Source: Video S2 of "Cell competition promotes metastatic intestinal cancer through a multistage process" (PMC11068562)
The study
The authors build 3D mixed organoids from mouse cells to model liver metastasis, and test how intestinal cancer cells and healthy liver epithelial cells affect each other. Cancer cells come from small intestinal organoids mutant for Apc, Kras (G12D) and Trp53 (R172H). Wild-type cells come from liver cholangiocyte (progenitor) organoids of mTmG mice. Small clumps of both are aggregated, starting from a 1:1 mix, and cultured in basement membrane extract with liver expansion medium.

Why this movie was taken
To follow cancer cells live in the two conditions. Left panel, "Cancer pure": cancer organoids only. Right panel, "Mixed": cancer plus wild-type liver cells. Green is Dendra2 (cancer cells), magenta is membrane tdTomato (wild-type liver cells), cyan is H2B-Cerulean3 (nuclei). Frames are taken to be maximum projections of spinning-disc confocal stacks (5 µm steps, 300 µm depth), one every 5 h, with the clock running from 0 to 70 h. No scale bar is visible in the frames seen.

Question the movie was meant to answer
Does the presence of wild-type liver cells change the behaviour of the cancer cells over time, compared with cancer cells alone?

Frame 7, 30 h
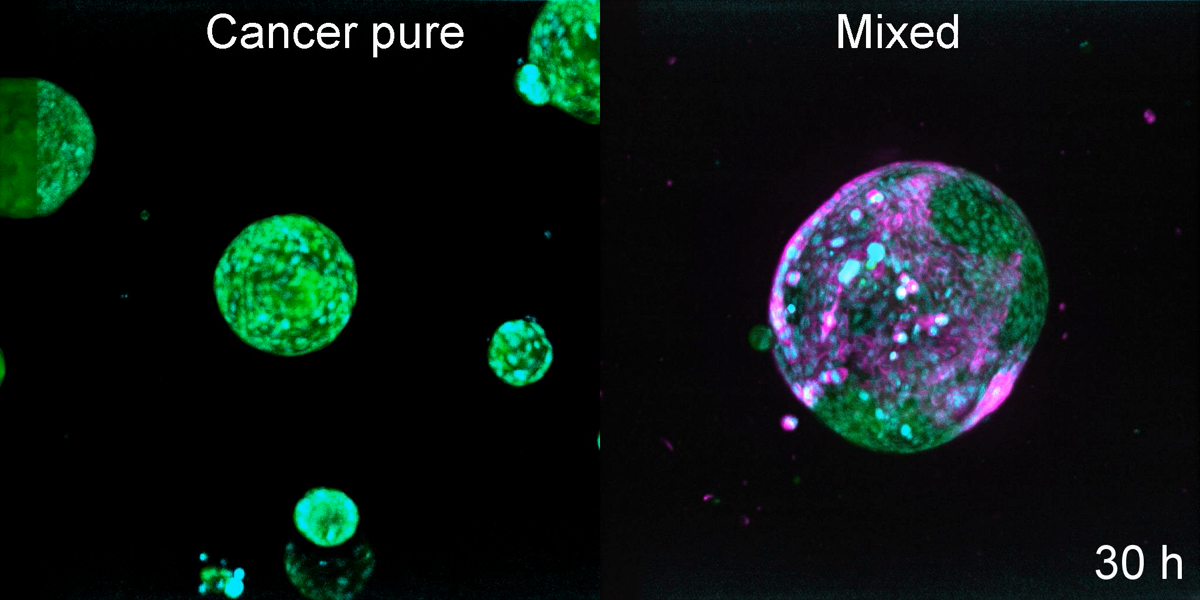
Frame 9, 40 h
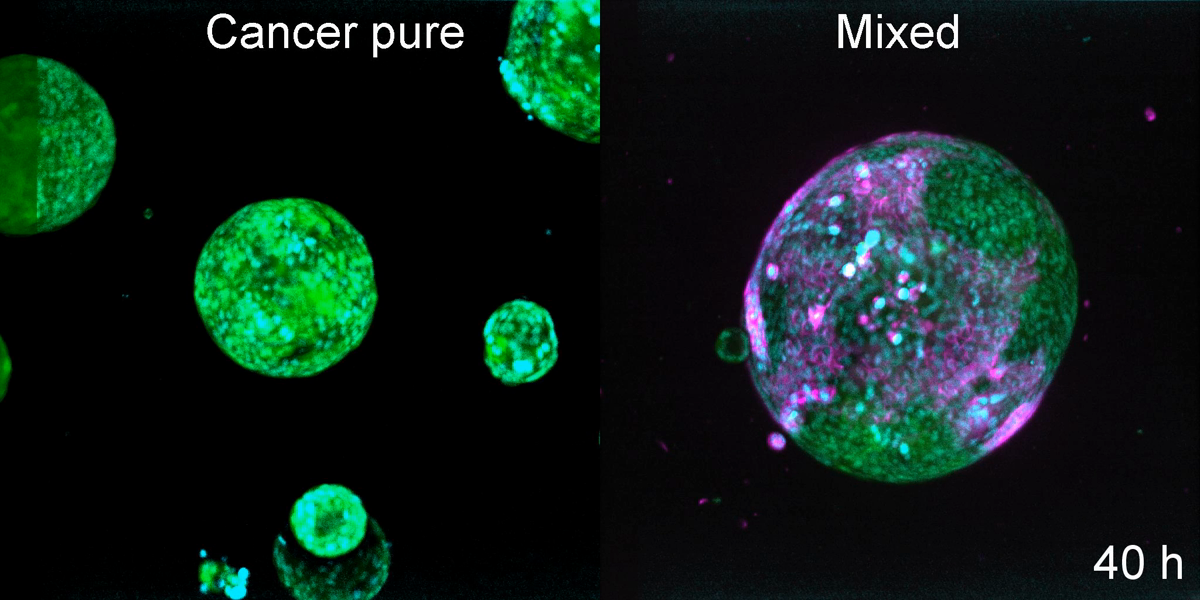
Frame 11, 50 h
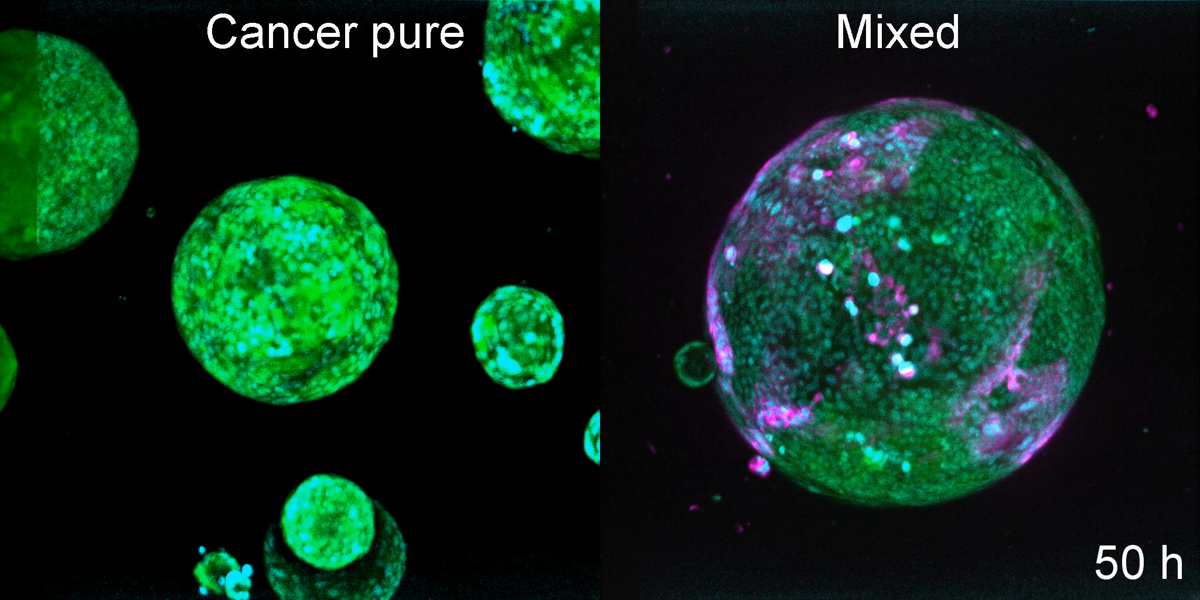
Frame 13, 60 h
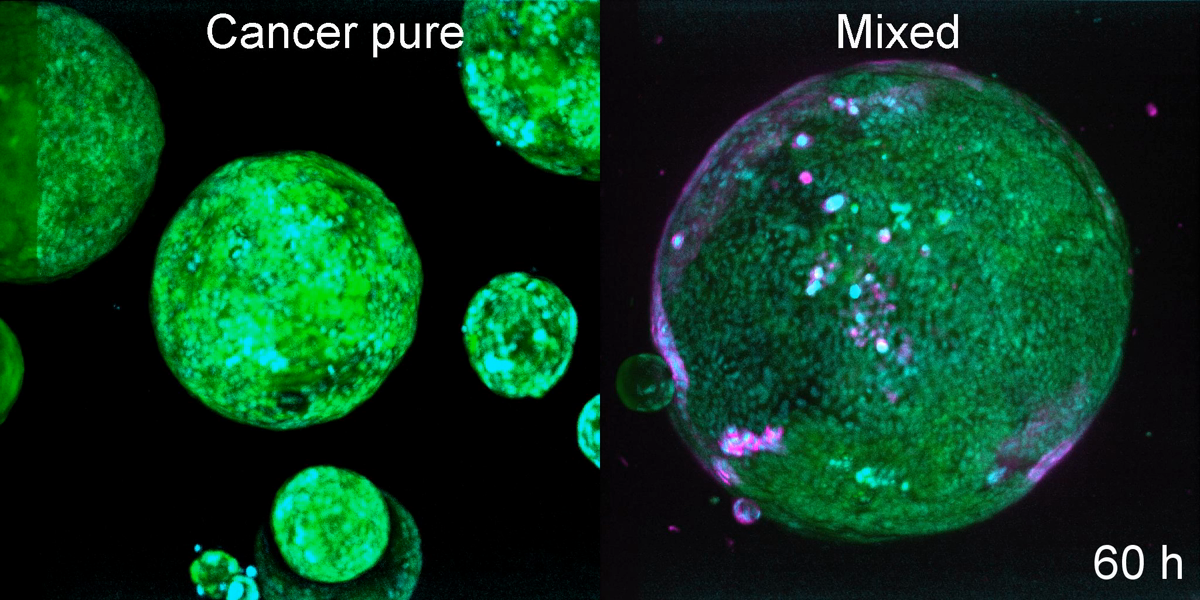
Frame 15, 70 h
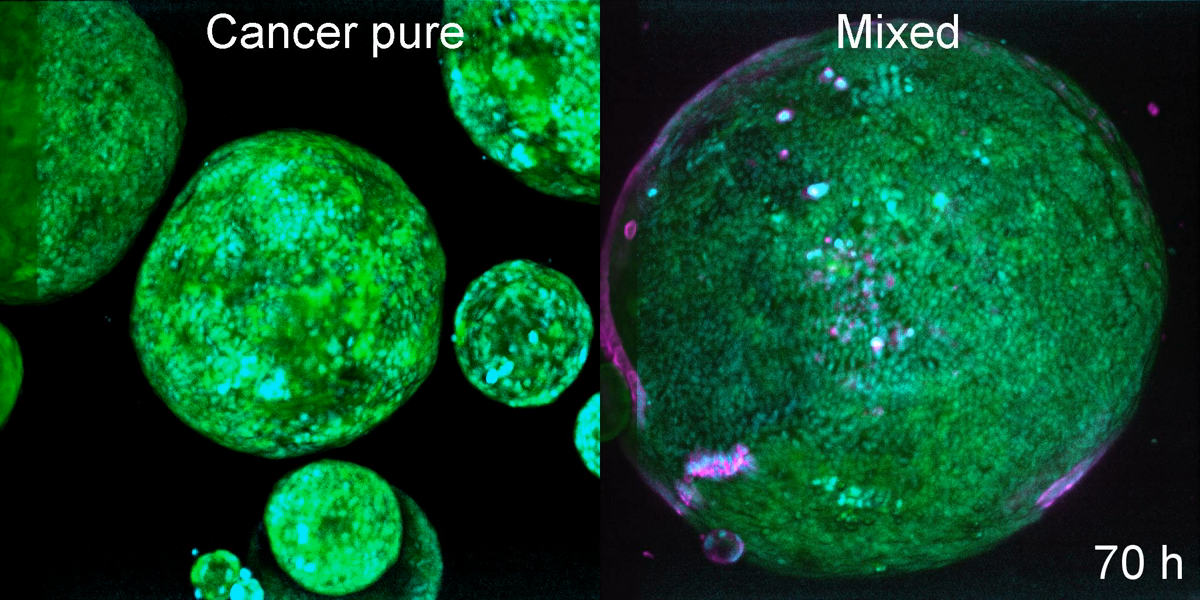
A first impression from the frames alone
The liver clearing follows the geometry of a growing sphere cut by a fixed imaging ceiling. Frames: clearing starts at 40-45 h, when the cyst is about 200-215 image pixels wide. The remnants then end at about half the radius at 50 h, three-quarters at 60 h and 85-90% at 70 h. Inference: if the floor stays put and the roof rises, these rough readings give a ceiling about 215-245 pixels above the floor at every time, close to the width at which clearing began. One height therefore roughly explains both onset and spread. The pure cancer organoid stays narrower than this and shows no clearing. Imaging could thus produce most of the striking late loss of liver cells, which matters for the movie's main question. The slight upward drift of the estimate leaves room for some real loss or for a moving floor.

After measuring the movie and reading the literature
Liver cells leave the scan, probably not lost
In one growing mixed organoid, the liver cells that seem to be wiped off the middle are probably still there: the roof of the ball seems to have grown above the highest plane the microscope recorded, so a widening circle of tissue drops out of the picture.

Between about 40 and 70 h, the magenta liver epithelium seems to be erased from the middle of the mixed cyst. A viewer would read this as cancer cells destroying liver cells. The shape of the erasure suggests otherwise, but this rests on one cyst, and the deciding test (the original z-stacks) could not be run.

What is seen: in polar maps centred on the cyst, the inner edge of the surviving liver sheet lies at one radius at 6 of 6 measured times, moving from 0.27 of the cyst radius at 45 h to 0.49, 0.69, 0.77, 0.82 and 0.86 by 70 h, with a spread of 0.02-0.09. Liver patches lose their inner parts in order of latitude, while their side borders with cancer cells move little. Competition should act at those borders; it should not carve a circle around the optical axis.

A sphere rising through a ceiling does this. With a fixed floor the ceiling works out at 368 px at 45 h and 434 px at 70 h. The first reader's single height is therefore only roughly right; a cyst that also expands downwards fits better. The size is plausible: 300 um of travel with a dry 20x/0.80 lens reaches perhaps 400-450 um in watery gel (optics knowledge), and the onset ceiling is about 365-410 um by the figure's scale bar.

Several results do not help. The cancer channel is lower inside the circle at 50 h, but similar steps were there before the red edge arrived and stay afterwards, so that test is inconclusive. Dendra2 inside rises by 65-70 h, which replacement by cancer cells would also give. Two of three large spinning-disc mixed cysts keep their central liver patches, which the ceiling account must place on the floor. A pure liver cyst in Video S1, half out of frame, does develop a tdTomato-poor zone without any cancer cells, a partial repeat.

The paper shows this same cyst in Fig. 2A' without comment. It reports no evidence for increased apoptosis or extrusion in these movies, and liver counts rising about threefold on average, so the clearing is no part of its claims. The nearest paper opened is the group's own protocol, which warns that organoids must stay within reach in z.

I conclude that an imaging-depth limit is the main cause in this cyst (about 80%), with real loss the chief rival (about 12%). If so, roughly 18-24% of its surface is unseen at 60-70 h. Whether published counts are affected is untested.

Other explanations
(a) Real loss of liver cells, with cancer cells taking over the roof: about 12% as main cause. For: debris in the centre; late rise of Dendra2 inside; 2 of 3 large mixed cysts do not clear; elimination is established in intestinal mixed organoids (PMC8278394). Against: concentric order of loss with nearly fixed cancer borders; the authors found no evidence for increased apoptosis or extrusion of wild-type cells in these movies. Some loss inside a hidden cap cannot be excluded.
(b) Gradual depth attenuation or spherical aberration rather than a hard last slice: included in the 80%, perhaps a quarter of it. It fits the early dimming and the drift. Not separable without stacks.
(c) Bleaching, drift or display scaling: about 2%. Remnants and debris outside the circle stay bright in the same frames.
(d) Thinning of the liver sheet at the apex, diluting tdTomato: about 5%. The early dimming permits it; the sharp moving edge argues against it.

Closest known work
Nearest: PMC8666359 (opened), the same group's mixed-organoid protocol: determine the maximum Z-dimension carefully before selecting positions "to ensure the organoids stay within reach during acquisition". Same hazard, stated generally. What is left as new is only that this published movie probably shows it, with a rough geometric estimate.
PMC8278394 (opened), intestinal mixed organoids: wild-type cells gradually disappear and extrude into the lumen. Similar appearance, but real loss with caspase-3 staining.
PMC11068562 (source, opened): see above.
PMC5358112 (abstract only): culture that limits organoid height for confocal time-lapse; related problem.
PMC4536040 (abstract only): focal shift from refractive index mismatch; the principle behind my depth estimate, different objective.

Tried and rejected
Dendra2 as a second-channel test: first looked supportive at 50 h, but similar steps precede the red edge and stay after it, so it is withdrawn as support. Edge detection failed at 40 h (f=0, IQR 0.26), so onset relies on viewing and the 45 h value. The automatic reading of the upper-right red hole was useless after 40 h, once it merged with the clearing. Nuclear texture profiles were uninformative. The upper pure wild-type cyst in mmc2 loses red but keeps cyan; unexplained and not counted. A strict single ceiling height was rejected because of the 18% drift.

